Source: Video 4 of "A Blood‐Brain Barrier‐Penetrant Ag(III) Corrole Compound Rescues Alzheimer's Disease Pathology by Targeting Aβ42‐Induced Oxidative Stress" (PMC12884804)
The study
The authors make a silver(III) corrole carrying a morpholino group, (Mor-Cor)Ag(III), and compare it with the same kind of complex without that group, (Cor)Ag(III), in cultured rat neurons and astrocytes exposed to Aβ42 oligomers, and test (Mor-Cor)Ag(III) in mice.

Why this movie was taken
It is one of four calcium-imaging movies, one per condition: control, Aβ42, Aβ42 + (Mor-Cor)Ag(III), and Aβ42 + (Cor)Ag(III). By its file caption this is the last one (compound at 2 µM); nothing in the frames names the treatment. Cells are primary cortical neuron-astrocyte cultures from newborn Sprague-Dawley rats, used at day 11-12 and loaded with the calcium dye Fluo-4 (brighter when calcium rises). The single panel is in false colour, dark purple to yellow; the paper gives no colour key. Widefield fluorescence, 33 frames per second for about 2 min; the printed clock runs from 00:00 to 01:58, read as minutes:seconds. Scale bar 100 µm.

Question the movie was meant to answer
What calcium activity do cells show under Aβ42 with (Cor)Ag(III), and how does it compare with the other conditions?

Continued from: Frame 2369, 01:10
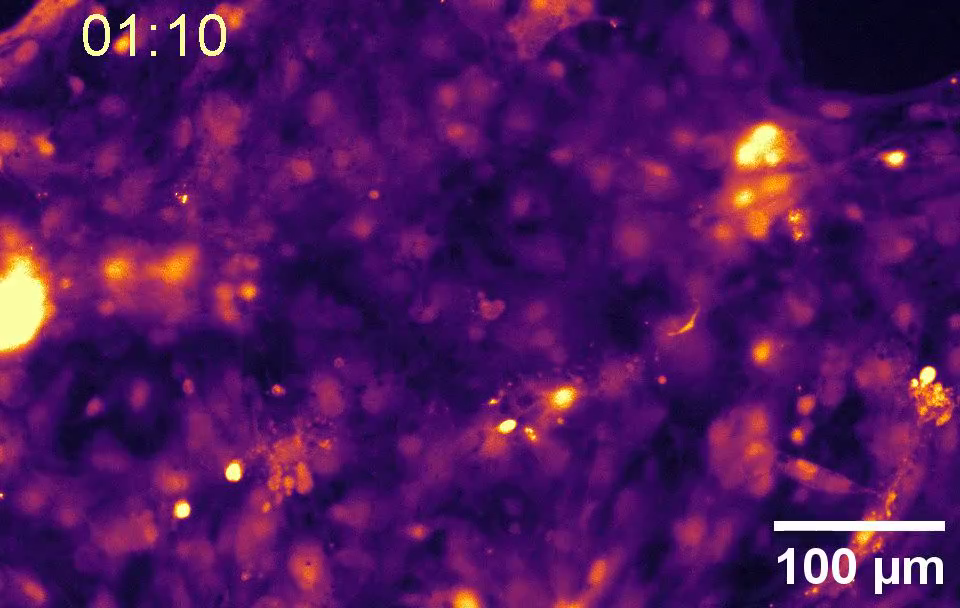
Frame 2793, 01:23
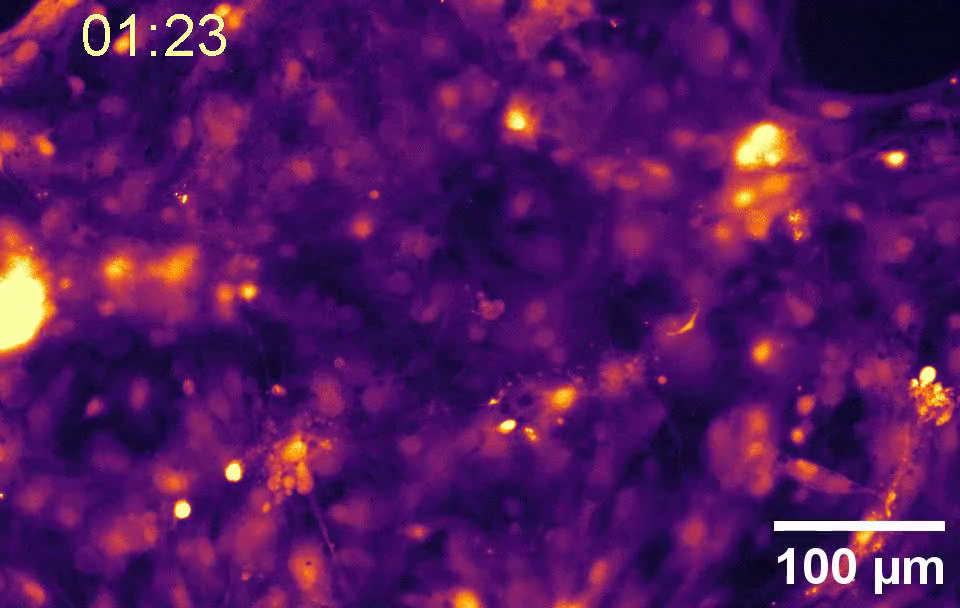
A granular cell in the lower left carries calcium through its whole structure in sequence. From about 72 seconds a straight upper process, roughly 50 µm long, lights up as the soma starts to rise. The soma is saturated from about 74 to 81 seconds while the upper process fades. A thin process on the opposite side then brightens from about 76 and stays visible at 83, when the soma is itself clearing but still well raised. That order fits a wave relayed by IP3 receptors through an astrocyte, though overlapping processes of neighbours could mimic it. Granular clusters can look like fragmentation or trapped dye; here at least, a cell within one still signals and recovers.

Far away, a group of cells left of the upper-right clump rises from about 73 seconds, peaks near 77 and fades. An upper-middle soma then lights up sharply, within about a second around 83 seconds, with a halo suggesting short branches. The earlier lower-middle soma continues its slow clearance. Activity remains local and staggered, with no network burst.

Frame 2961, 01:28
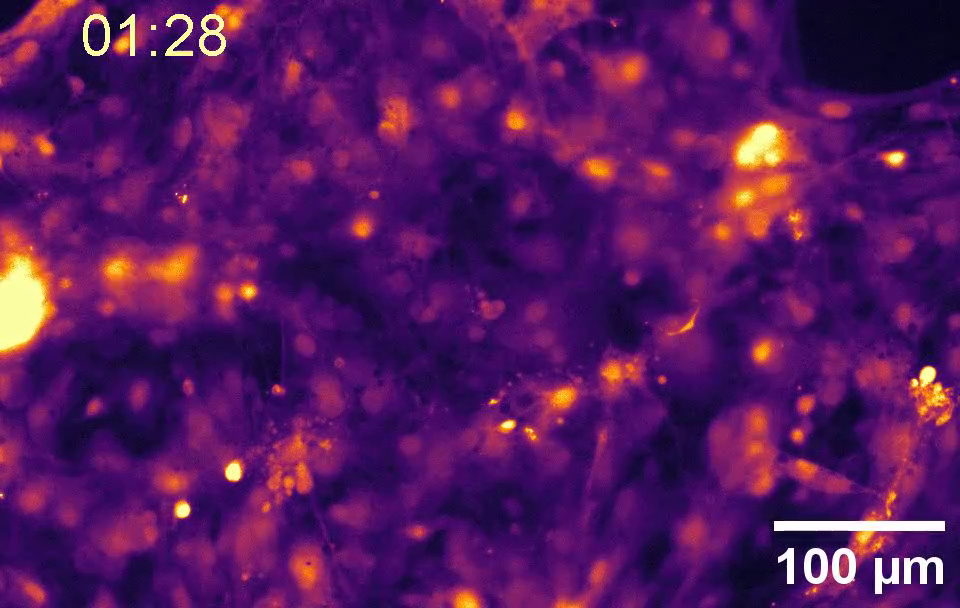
A calcium rise now passes from the upper-middle soma toward its right-hand neighbours. The soma stays near its peak until about 86 to 87 seconds, then fades. From 84 seconds a broad, branching zone beside it brightens progressively away from the soma, and a compact cell at its far end, about 55 µm away, climbs from about 85 and is still rising at 88, when the zone is already dimming. That order, at roughly 15 to 20 µm per second, lies within the 9 to 23 µm per second measured in cultured astrocytes (PMC5640625) and fits a wave carried by IP3 receptors and passed on through gap junctions or released ATP. It is the clearest candidate so far for spread between cells, though overlapping independent responses remain possible.

The hazy cell near the top, active before at about 15 seconds, rises again more gradually. On the other side, a soma to the left climbs to a shoulder by about 87, and the granular branch of the upper-left round soma lights up within about a second near 88; whether these belong to the same wave is unclear. Separately, a granular cell right of the lower-middle soma rises over several seconds with the spindle-like process below it, and the lower-left granular cell loses most of its remaining rise. Signalling is regional, with no network burst.

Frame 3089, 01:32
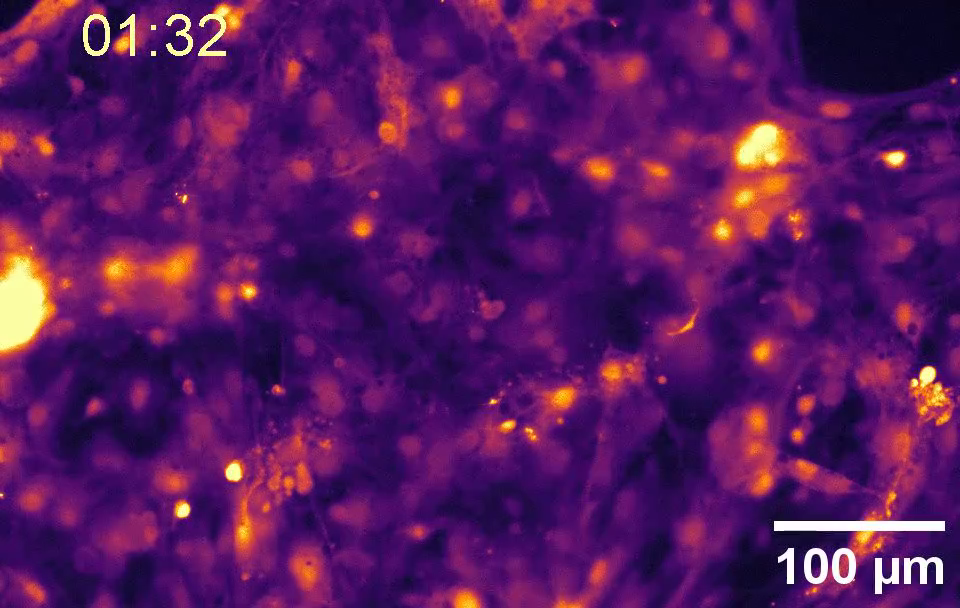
Calcium clears from the upper-middle soma that began the rightward spread, while a second local cascade unfolds to its left. That soma has lost more than half of its rise by 90 seconds and most of it by 92, and the broad zone beside it dims, but the compact cell at the far end stays high.

In the upper-left round-soma cell, the granular arbor is already raised at 88 seconds. The round body at its lower edge fills by 89, peaks near 90 and then begins to fade, and a long process above is bright by 92. This is its fourth event, after those near 8, 24 and 52 seconds, and the arbor leads again, which fits IP3-driven release starting in an astrocyte's branch and makes one cell more likely than an overlap. The neighbouring soma between the two groups had climbed to a shoulder before this arbor lit, and climbs again from about 89. From the upper-middle soma to this neighbour and on to the arbor, the steps of 30 to 40 µm took two to three seconds each, so a leftward relay at wave speed is possible, though not proven.

Below the lower-left granular cell, a thin curved process brightens from about 90 seconds and the elongated body it joins follows within a second. That body was saturated when the movie began, so it recovered and fires again. A soma left of the upper-right clump and, more slowly, two cells down the right side are also rising. Signalling remains regional, with no network burst.

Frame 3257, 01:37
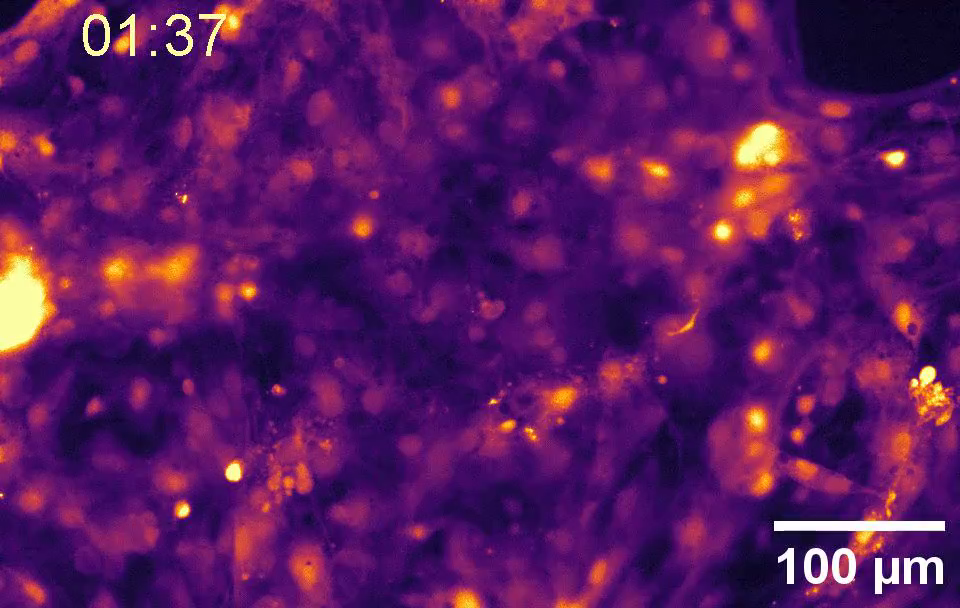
Clearance now dominates on the left and centre of the layer, while a few cells on the right go on raising their calcium. In the upper-left round-soma cell, the round body loses most of its signal by about 95 seconds and the granular arbor fades with it, leaving a thin process slightly raised for longer. The soma to its right clears more gradually. The thin curved process at the lower left clears, and in the elongated body the signal moves on toward its lower end, roughly 8 µm per second, peaking there near 97 as the upper part fades. That slow travel fits store release relayed by IP3 receptors. The granular cell right of the lower-middle soma also dims.

The compact cell at the end of the earlier rightward spread stays raised but is starting to fall. Its neighbour, about 30 µm farther right, has been brightening gradually since about 88 seconds. This could be delayed relay through ATP or gap junctions, but a lag of many seconds equally allows an independent event. The soma left of the upper-right clump saturates by about 95 seconds, and two cells farther down the right side continue ramps that began near 89. They are too far apart, and too close in time, for a typical astrocytic wave. There is still no network burst.

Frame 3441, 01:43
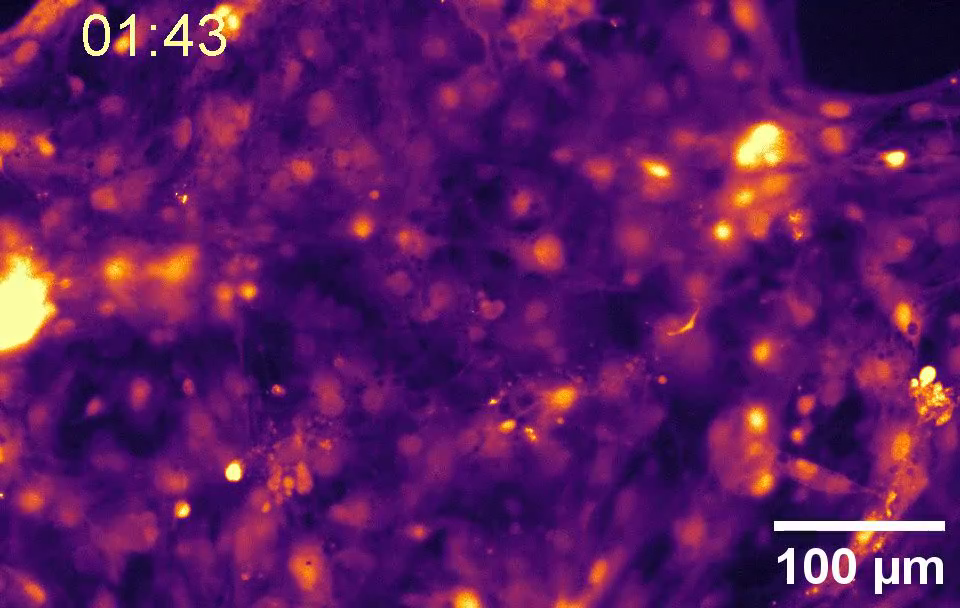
Calcium builds in one central cell while several earlier responders clear theirs. This is the cell that responded near 43 seconds, so it is signalling again. It glows broadly and weakly from about 95 seconds. Calcium then concentrates in its rounded soma over about four seconds, is high by 101 and is at its peak near 103, with a faint broad zone on its left. That smooth ramp fits IP3-driven store release outpacing uptake in an astrocyte, though summed neuronal spikes could look similar.

About 80 µm to its left, a granular cell rises more weakly from about 98 seconds. On the other side, a small body some 50 µm away jumps in under a second at 99, peaks near 100 and is half cleared by 103; it also flashed near 59 and 88. Its abrupt, repeated events are the most neuron-like seen here, and its peak before the central soma's makes a wave starting from that soma unlikely.

The compact cell at the end of the earlier spread and a soma near the top middle lose calcium gradually, and a cell beside the cell-free gap becomes brighter. The resting glow of most of the layer has climbed back to about its starting level since 56 seconds, while fixed bright granules kept fading, so brighter illumination is not the cause; resting calcium, or light from cells out of focus, has risen. Signalling stays sparse, with no network burst.

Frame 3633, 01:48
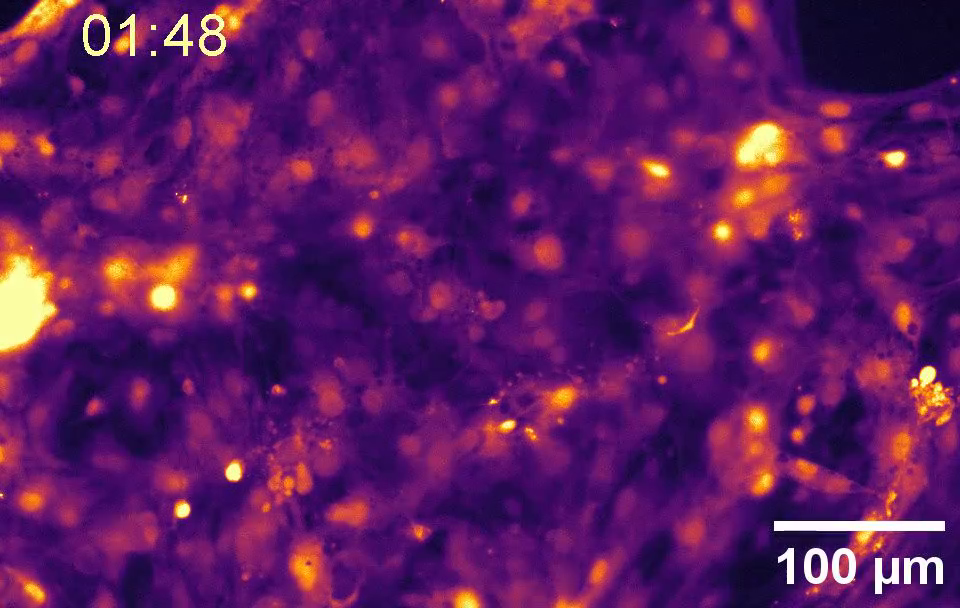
One rounded cell near the large saturated clump at the left edge undergoes the strongest abrupt calcium rise of this interval. Its soma lifts faintly from about 103 seconds, fills within about a second by 105 and stays saturated to 108, with no process visibly leading it. That differs from the branch-to-soma rises seen earlier and could be a neuron firing strongly, or sudden calcium entry through a failing membrane. Saturation hides any early decline, so whether it recovers is the useful test.

Slower signals build elsewhere. An irregular soma in the lower left and a second soma to its upper right brighten together over several seconds, a thin process lights up at the bottom edge below them, and a broad upper-middle zone rises over about two seconds and peaks near 107.5, which fits astrocytic store release. Beside the lower-middle cell, its broad lower-left process and the small oval body rise from about 103 to 104 while its soma and the branches around the dark gap stay flat, perhaps a weak second event that starts in the process. Meanwhile the central soma begins to dim and a cell above the newly bright one clears. Activity remains scattered, with no network burst.

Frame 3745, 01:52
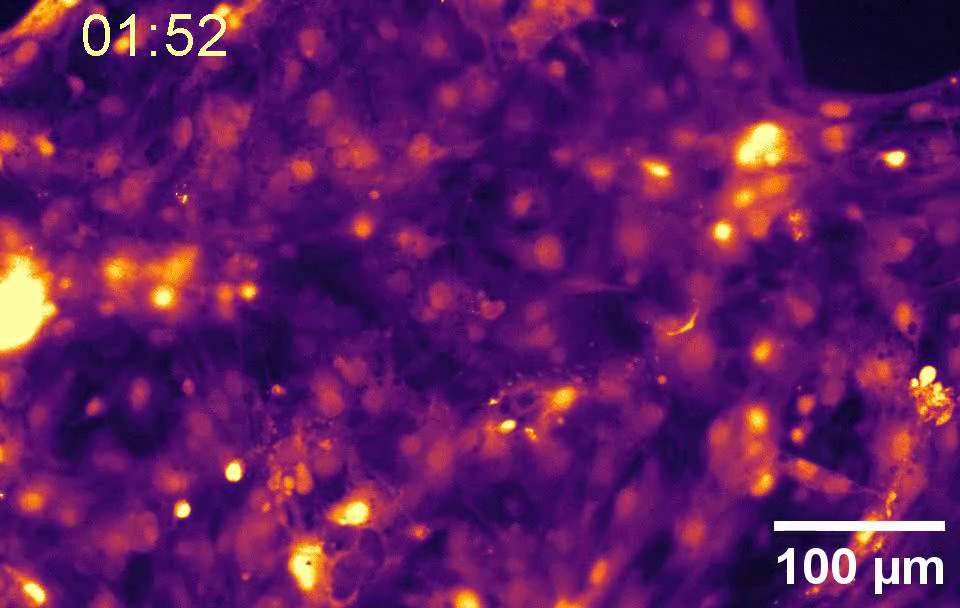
Calcium release now builds in two neighbouring lower-left cells together. The irregular soma that was already rising and another, about 45 µm to its upper right, both ramp smoothly, pass half of their rise near 110 seconds within a fraction of a second of each other, and are at or near saturation by 112. At the speed of waves in cultured astrocytes (PMC5640625) a relay across that gap would take two to five seconds, so a shared signal or coincidence fits better than one cell triggering the other, with IP3-driven release outpacing uptake in both. The second soma is the one that filled near 8 seconds, so it has fired again after about 100 seconds.

The rounded cell near the left-edge clump has passed its test: its saturated core shrinks steadily and is nearly gone at 112. Clearance works there, which argues against lasting entry through a failing membrane and leaves strong neuronal firing or a fast store release.

The broad process below the lower-middle soma keeps brightening and the soma follows from about 110 seconds, supporting a second, process-led event there. A cell in the upper middle also rises, and the small central-right body flashes again near 110. Onsets stay local, with no network burst.

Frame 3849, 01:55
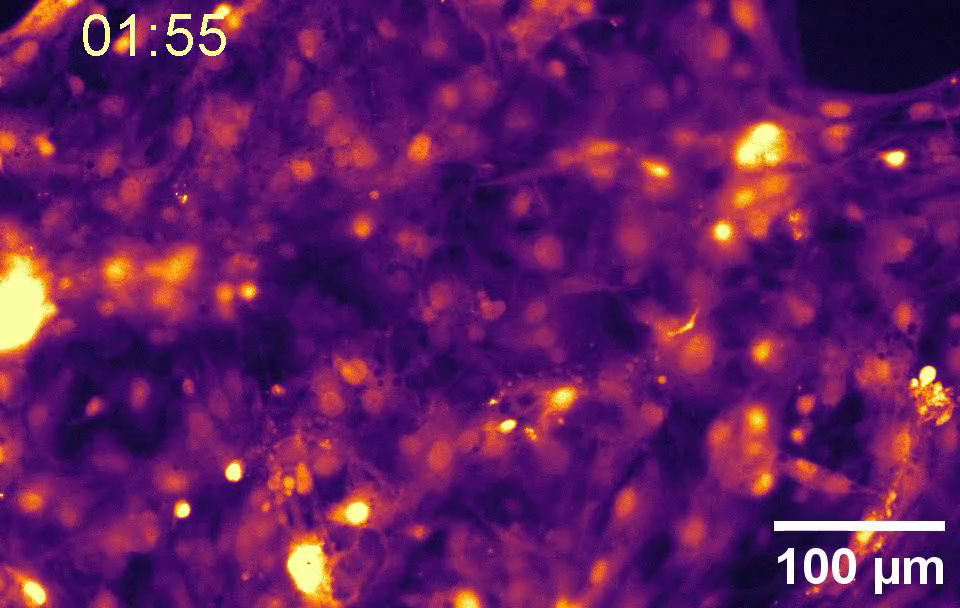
A cell in the upper middle now sends calcium both ways from the base of a long process. The base lights up at about 113 seconds; a broad zone beside the bright elongated cell, about 30 µm one way, follows at about 114, and the far end of the thin process, about 45 µm the other way, around 115. Both fronts move at roughly 20 µm per second, which fits IP3-driven release spreading through an astrocyte from a branch point near the body (9 to 23 µm per second in culture, PMC5640625), although an overlapping cell or a neuron remains possible.

Three other cells rise too: a compact one farther left, one above the lower-left pair by about 112 seconds, and a large rounded soma beside the little-changed curved process, which has been ramping since about 108. The last is apparently the cell that peaked near 29 seconds, so it refilled its stores or otherwise stayed excitable. The lower-middle soma also keeps building its second rise.

In the lower-left pair, the irregular soma's saturated area widens while its neighbour's stops growing. The abrupt responder near the left-edge clump loses most of its rise, confirming recovery. No network burst appears.

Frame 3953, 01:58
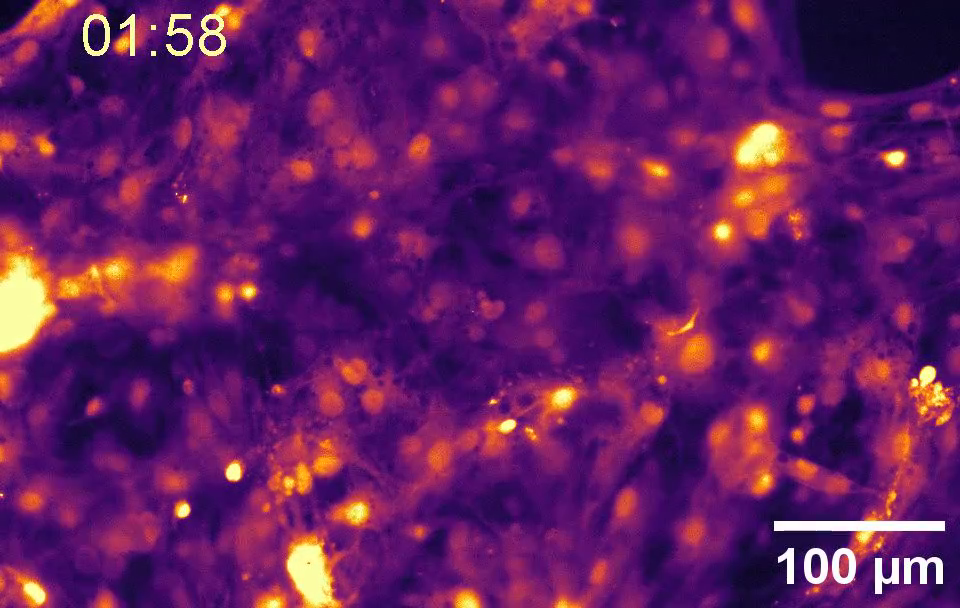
A branched cell beside the left-edge clump starts a transient, calcium filling its body and a forked process within about a second around 116 seconds; a thin lower branch follows by about 117, and the body dims slightly by 118. Rapid astrocytic store release or neuronal firing could do this. The lower branch lies where a process lit near 43 seconds, so it is probably the same one.

The signal in the upper-middle cell begins to clear in the order it arose: the process base first, then the broad zone, while the process tip peaks last, near 117. That orderly decline suggests, without proving, one cell. A cell to its lower right keeps rising, the large rounded soma and the lower-middle soma reach a plateau, and a soma within the lower-left granular cluster brightens last. Nearby, the irregular soma stays saturated while its neighbour largely leaves saturation. The resting glow of the layer is now above its level at the start.

Under this treatment, the movie shows sparse, staggered transients with occasional local spread, recovery in many cells and repeated firing in several, but no network burst. Neither cell type nor any protective or harmful effect can be settled from this movie alone.

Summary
Neurons and astrocytes keep cytosolic calcium low by pumping it out or into the endoplasmic reticulum; brief entry or store release raises it, and Fluo-4 reports the rise. Here cells signalled mostly alone or in small local groups. An upper-left group rose at 4-9 s, some processes before somata, and largely cleared by about 20 s. Slower cells ramped over about ten seconds to peaks at 25-29 s and took as long to recover. A lower-middle cell fired strongly at 55-56 s, its branches first and a broad process about two seconds after its soma. Around 83-88 s calcium apparently spread about 55 µm rightward from an upper-middle soma at 15-20 µm/s, the clearest candidate for spread between cells. Many cells fired more than once, and onsets were denser after about 70 s, as the layer's resting glow, which had sunk until about 56 s, rose again. Slow ramps, branch-led rises and local spread fit IP3-driven astrocyte signalling, but some rapid events could be neuronal. Most responders recovered, whereas several bright bodies stayed high, from overload, trapped dye or thickness. No network-wide burst appeared.

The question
Partly. Under this treatment (identified only by the caption), cells show sparse, asynchronous transients lasting seconds to tens of seconds, occasional local spread and no network burst. The upper-left group (4-15 s), the large rounded soma (16-41 s) and the upper-middle spread (83-88 s) show this best. This movie alone holds no comparison, but its three companions do. In the Aβ42 movie, eight field-wide bursts each raise roughly a quarter to a half of the field within a second; here the fraction rising together never exceeds about 4%. Counted the same way, transients per 10 µm square over two minutes are about 0.03 in control, 0.1 with (Mor-Cor)Ag(III), 0.4 here and 1.7 with Aβ42. So activity here is higher than with (Mor-Cor)Ag(III), in line with the authors' caption, but without the synchrony of Aβ42 alone. This rests on one field per condition, with unknown display scaling, different cell mixtures and no pre-treatment period, so it suggests but cannot establish what (Cor)Ag(III) does.

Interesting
1. A small right-edge cell rises from about 25 s and is still bright at 118 s; the lower-middle oval body also stays high after about 60 s. This could mean failing clearance or sustained entry in particular cells. The persistence is clear, the cause uncertain. Ratiometric calcium imaging with a death dye, then removal of external calcium, would test it.

2. Some processes brighten before their somata. The upper-left round soma does so repeatedly: its events near 24, 52 and 88-90 s each start in an adjoining granular branch. Astrocyte branches may initiate signals, perhaps near synapses; in mouse hippocampus, astrocyte signals tend to run from processes to soma (PMC11089000). Confidence is moderate, because overlapping cells could mimic the order. Sparse GFAP-driven GCaMP, with IP3-receptor or glutamate-receptor block, would test it.

3. Many cells active in the first half fire again 50-105 s later: the elongated lower-left cell (0 and 92 s), the hazy top cell (16 and 89 s), the lower-left soma (9 and 114 s), the central cell (43 and 103 s) and the large rounded soma (29 and 118 s). This could be slow store refilling or a shared slow input, as the layer's resting glow also falls and returns. Confidence in the repeats is high, in a common rhythm low, with so few cycles. Longer recordings with SERCA block or tetrodotoxin would help separate store cycling from neuronal drive.

